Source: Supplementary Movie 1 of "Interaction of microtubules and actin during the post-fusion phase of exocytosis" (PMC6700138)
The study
The authors use live fluorescence microscopy of primary alveolar type II cells, isolated from rat lungs, to study the cytoskeleton during exocytosis. These cells secrete surfactant from large vesicles (over 1 µm).

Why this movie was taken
It is part of the basic description of microtubule dynamics in secreting cells; no inhibitor is described for it. Cells express EB1-GFP (green, left panel), which labels the growing plus ends of microtubules, and actin-DsRed (red, middle panel), which reports actin. LysoTracker Blue (blue, right panel) accumulates in acidic secretory vesicles and diffuses out when a vesicle fuses with the plasma membrane, so it is used to time fusion. The three panels show the same region of a cell. Cells were stimulated to secrete on the microscope (100 µM ATP in the methods); the moment of addition is not given. The white arrowhead marks the site the authors followed. Widefield imaging, 40x oil objective, one frame per 1.5 s for about 5 min; the printed clock runs from 0 to 298 s. No scale bar is visible in the frames supplied.

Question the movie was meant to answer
How are growing microtubule ends distributed relative to secretory vesicles and actin during stimulated secretion, and does this change over time?

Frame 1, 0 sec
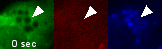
Alveolar type II cells store surfactant, a poorly soluble lipid-protein material, in large acidic vesicles called lamellar bodies. ATP acts on purinergic receptors and raises calcium, driving these vesicles to fuse with the plasma membrane. Earlier work shows that surfactant does not simply diffuse out: the fused vesicle acquires an actin coat whose contraction helps expel it. Microtubules are less well understood here. EB1 binds their growing plus ends, so EB1-GFP can show whether growth is directed toward vesicles, while LysoTracker loss times fusion and actin-DsRed reports coating.

At the start, a cluster of about seven or eight vesicles sits in the cytoplasm, visible as round voids that exclude EB1-GFP. EB1 is mostly diffuse, and no distinct comets or rims around vesicles are resolved; the brighter area beside the cluster may be thicker cytoplasm or a microtubule-rich region. Actin shows no coat around any vesicle, only weak diffuse signal. LysoTracker loads the vesicles unevenly. The arrowed vesicle in the middle of the cluster, its neighbour on the side away from the nucleus and the largest vesicle below them hold a broad haze about twice as bright as nearby cytoplasm, while another vesicle is three times as bright and one spot brighter still. The haze could include blurred light from bright compartments, but with no actin coat the three are most likely still unfused.

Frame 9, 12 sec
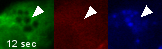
The cell is still in a pre-fusion state at the followed site. The vesicle cluster keeps its arrangement and no actin coat forms. The arrowed vesicle and its two neighbours hold their moderate LysoTracker signal, about twice that of nearby cytoplasm, without loss over 12 seconds, whereas fusion should release the dye within seconds. The brightest compartment dims slightly at most. Steady dye and no coat together make it unlikely that any of the three has already fused.

EB1 is now a little more informative. A small bright focus beside the cluster stays in place for all 12 seconds, at the margin of a large, rounded, dimmer area that is probably the nucleus. A single growing end would usually travel a micron or more in that time, so this is more likely a microtubule-organising site or several overlapping microtubule ends. Faint streaks nearby fit microtubules passing the vesicles, but no growth toward one vesicle can be followed.

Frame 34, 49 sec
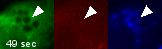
The first vesicle has fused with the plasma membrane. It is the arrowed vesicle's neighbour on the side away from the nucleus. Its LysoTracker signal holds steady until 45 seconds, then drops by half within one frame and reaches a floor darker than the nearby cytoplasm by 48. The other loaded compartments keep their dye, so bleaching or a focus shift cannot explain it; an open fusion pore can. The vesicle's EB1-free void widens at the same moment, gaining about a third in area by the early fifties. Swelling after fusion is known from other work in these cells, probably by water uptake into the surfactant (PMC2882333).

No actin coat is visible yet. In these cells actin starts to coat a vesicle about 7 seconds after fusion (PMC4359923), so this fits a vesicle caught just after pore opening. The arrowed vesicle itself still holds its dye.

The EB1 focus beside the probable nucleus flickers but holds its position. EB1 shows no clear gathering at the fusing vesicle, so nothing here suggests that microtubule growth is redirected toward it before or at fusion.

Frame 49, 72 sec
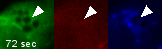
The first fused vesicle now wears an actin coat, and the arrowed vesicle has fused in turn. Around the first vesicle, actin is absent at 48 to 52 seconds but forms a faint, steady ring by about 54 to 62, roughly 8 to 15 seconds after its dye loss. That delay is close to the 7 seconds measured in these cells (PMC4359923). The arrowed vesicle loses its LysoTracker between about 54 and 63 seconds, while the bright compartments touching it keep theirs. It swells slightly, and from about 66 seconds actin begins to gather at its edge, first on the side facing the coated neighbour. The largest vesicle still holds its dye.

EB1 reveals a growth event. From about 54 seconds a bright elongated patch leaves the stationary focus and advances along the margin of the probable nucleus toward the largest vesicle, covering most of a vesicle diameter by 72. It behaves like one growing end or a small group of them on one track, which supports the focus as a microtubule-organising site. It heads away from the two fused vesicles and was already moving before the largest vesicle lost any dye, so fusion of that vesicle cannot have triggered it.

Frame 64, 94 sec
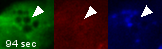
The largest vesicle has fused, making three neighbours in about 30 seconds. Its LysoTracker haze falls between 72 and 79 seconds, with the midpoint at 75, while the brightly loaded compartment touching it keeps its dye. So quick and local a loss fits release through a fusion pore. Earlier work finds that fusion lets calcium enter locally and suggests this could encourage fusion nearby (PMC2882333); a general calcium response would also fit. All three remain EB1-free voids, so none has collapsed into the plasma membrane.

Actin coats are forming in the same order as the fusions. The outer neighbour's ring strengthens, the arrowed vesicle gains a ring of its own by about 76 to 84 seconds, and a ring starts around the largest vesicle at about 85 to 94, some 10 to 20 seconds after its dye loss. Actin is strongest where the coats touch. The outer neighbour's void is also shrinking back from its swollen size.

The EB1 patch reaches the flank of the largest vesicle at about 80 to 90 seconds, then fades into a weaker line along the same track, which remains EB1-positive at 94. EB1 forms no rim around any new coat.

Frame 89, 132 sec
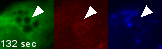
All three fused vesicles are now fully coated with actin. The rings around the arrowed vesicle and its outer neighbour persist throughout, and the ring around the largest vesicle thickens from 94 seconds to a plateau near 120. In other work, such coats assemble on fused vesicles through Rho, probably with formins, then contract to squeeze surfactant out (PMC4359923). Compression is modest so far. The outer neighbour has shrunk from its swollen peak near 60 seconds back to its pre-fusion size by about 120, losing roughly an eighth of its diameter. This could be early contraction or just the end of swelling. The arrowed vesicle is only starting to lose its swelling, and the largest has hardly changed. The unfused, loaded vesicles show no rings and no abrupt dye loss, so coating is restricted to vesicles that have fused.

EB1 still marks the stationary focus and the track leading to the largest vesicle, where the signal now reaches farther along that vesicle's edge. The growth began before that vesicle fused and forms no rim, which argues against recruitment by the coat.

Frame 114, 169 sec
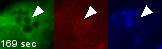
The three actin coats persist while the vesicles hold or slowly lose volume. Each ring is faint in single frames but steady through the whole interval, strongest at the wall shared by the arrowed and largest vesicles. The arrowed vesicle has relaxed from its swollen size to about its pre-fusion width by 160 seconds, and its coat has drawn in with it. The outer neighbour stays at its pre-fusion size while actin thickens across it, and the largest vesicle barely changes. Coats therefore need not close quickly: in other work about two thirds of coats contract fully within ten minutes (PMC4359923), so uncompressed coats 90 to 120 seconds after fusion are not abnormal. The still-loaded vesicles show no rings and keep their dye.

EB1 persists at the focus and, more weakly, along the nuclear-margin track, without building a rim. Microtubule growth therefore continues near the vesicles but shows no clear response to these uncompressed coats.

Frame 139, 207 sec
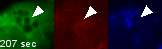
The fused vesicles are in a slow post-fusion phase, all three still coated with actin. The arrowed vesicle is the one that is changing: its EB1-free void narrows from its pre-fusion width to about nine tenths of it by 207 seconds, while its coat becomes brighter and smaller. That pattern, a complete coat strengthening as it closes, fits slow contraction. The largest vesicle and the outer neighbour keep their size despite equally lasting coats, so contraction may be weaker there or surfactant may resist it. The loaded compartments lose no dye abruptly, so no new fusion is evident.

EB1 shows growth away from the cluster. From about 185 seconds an EB1-bright end advances through the outer cytoplasm beyond the outer neighbour toward the cell edge, covering about one vesicle diameter by 207. The stationary focus and the track toward the largest vesicle persist. Microtubules are therefore also growing away from these vesicles, and growth is not aimed only at the coats. EB1 between the arrowed vesicle and its loaded neighbour rises slightly as that void narrows, too little yet to separate recruitment from returning cytoplasm.

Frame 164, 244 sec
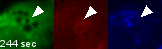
The arrowed vesicle is now being compressed inside its actin coat. Its EB1-free void narrows slowly until about 213 seconds, then quickly, reaching about two thirds of its pre-fusion width at 244 and still shrinking. Its actin ring, complete before the shrinkage, draws inward with it and brightens, so that by 240 seconds the hollow centre is filling with actin. A closing coat fits contraction that expels surfactant; membrane retrieval could add to it, but this view cannot show release. The largest vesicle keeps its size and its ring, and the outer neighbour keeps its void, so a focus shift does not explain the change. The loaded compartments show no abrupt dye loss.

EB1 responds at this site. As the coat closes, EB1 brightens on both flanks of the shrinking vesicle, most on the side facing its loaded neighbour, where it reaches about a third above the level around the fully swollen vesicle. Open cytoplasm and the stationary focus do not brighten. Growing ends may be gathering at the compressing coat, although cytoplasm returning to the vacated space would also raise the signal. The coated vesicles that stay large gain no such EB1.

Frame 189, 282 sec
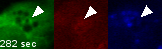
The arrowed vesicle's coat completes most of its compression while its two coated neighbours stay open. Its EB1-free void narrows on to just over half its pre-fusion width at about 267 seconds, becoming a small slot, and barely changes from there to 282. Its actin has condensed from a ring into a compact bright patch, which supports coat contraction as the main cause, with membrane retrieval as a possible contribution. The largest vesicle keeps its ring and size about 200 seconds after fusion, so a lasting coat alone does not ensure rapid compression. The loaded vesicles keep their dye, giving no sign of new fusion.

EB1 stays high on both flanks of the compressed coat and peaks on the side away from the loaded neighbour at about 267 seconds. EB1 in the whole area of the former vesicle is about a fifth above its level at 207, while nearby cytoplasm is unchanged. It flickers there at least as strongly as before, although fluctuations in open cytoplasm have become smaller. This is compatible with growing ends arriving at the compressed coat, although no single comet can be followed in and refilling by cytoplasm must contribute. Faint streaks beyond the largest vesicle, at 276 and 282, suggest other microtubules growing elsewhere.

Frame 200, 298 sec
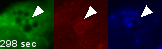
The recording ends with one of three coated vesicles compressed and two still open. The arrowed vesicle remains a narrow slot about half its pre-fusion width, and its actin is a compact patch joined to the coat of the largest vesicle, so its shrinkage has nearly stopped. Actin still rings the largest vesicle, which keeps its size. The outer neighbour also stays coated, with its void at about its pre-fusion size and its ring less hollow than before. Such unfinished contraction is common: in other work about a third of coats had not fully contracted ten minutes after fusion (PMC4359923). The loaded vesicles keep their dye.

EB1 remains raised on both flanks of the compressed coat, flickering without resolving into separate comets, and it does not rise around the two open coats. The stationary focus and faint streaks in the outer cytoplasm continue. Over five minutes, then, growing ends show no general shift with fusion or coating, but EB1 increases where a coat has compressed. How much of that increase is new microtubule ends rather than cytoplasm filling the vacated space cannot be settled in this widefield view.

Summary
Alveolar type II cells store surfactant in large acidic vesicles and release it slowly after fusion, helped by an actin coat on the fused vesicle. Here three neighbouring vesicles, moderately loaded with LysoTracker, fused in turn: the one farther from the nucleus at 46 seconds, the arrowed middle one at about 58, and the largest at about 75. Each lost its dye locally while brighter compartments beside it kept theirs. The outer vesicle swelled by about a third in area as it fused. All three gained actin coats in the same order, roughly 8 to 20 seconds after fusion, and kept them. Only the arrowed vesicle then compressed strongly: its coat closed, fastest from about 213 to 267 seconds, to about half its pre-fusion width and became a compact actin patch. The outer vesicle only lost its swelling, and the largest hardly changed. EB1 stayed concentrated at a focus beside the probable nucleus, probably a microtubule-organising site, from which one growth event ran along the nuclear margin before the largest vesicle fused. EB1 also brightened on both flanks of the compressing coat.

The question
The movie answers this partly. EB1 was mostly diffuse, excluded from vesicles, and enriched at the perinuclear focus. Growing ends moved both toward the largest vesicle (54 to 90 seconds) and away from the cluster toward the cell edge (about 185 to 215), so growth was not aimed only at vesicles. No EB1 rim appeared before fusion, at dye loss or during coating. The distribution did change during late compression: EB1 at the arrowed vesicle rose from about 213 seconds and stayed high to the end, while open cytoplasm, the focus and the two uncompressed coats showed no such rise. On its flanks the peaks reached about a third above the level around the swollen vesicle on one side and about a sixth on the other. This supports growing ends converging on compressed actin coats, but not firmly. Cytoplasm filling the vacated space also raises EB1 signal, and individual comets are not resolved. The actin signal is weak and the time of ATP addition is unknown.

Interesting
1. All three vesicles had complete, lasting coats, yet only one compressed within four minutes of fusion. It was one of the two smaller ones, so size, pore opening or surfactant resistance may set the pace more than coat presence. The difference is clear; its cause is not. Confocal imaging with a surfactant dye, with and without ROCK or myosin II inhibition, would separate weak contraction from blocked outflow.

2. Three adjacent vesicles fused within about 30 seconds, while better-loaded ones beside them did not. Local calcium entry after fusion has been proposed to promote fusion nearby (PMC2882333), but these vesicles could simply lie closer to the plasma membrane. I am confident of the sequence but not of any link. Local calcium imaging with an extracellular tracer would show whether vesicles open separately, one triggering the next, or through one another.

3. EB1 rose only where a coat had compressed, after compression began, so growing ends are more likely to follow contraction than to start it. Condensed actin may capture microtubule ends, or the signal may be returning cytoplasm. I am moderately sure of the timing and unsure of the cause. Co-expressing a free fluorescent protein as a volume marker would separate the two, and low-dose nocodazole would test whether growing ends affect compression.

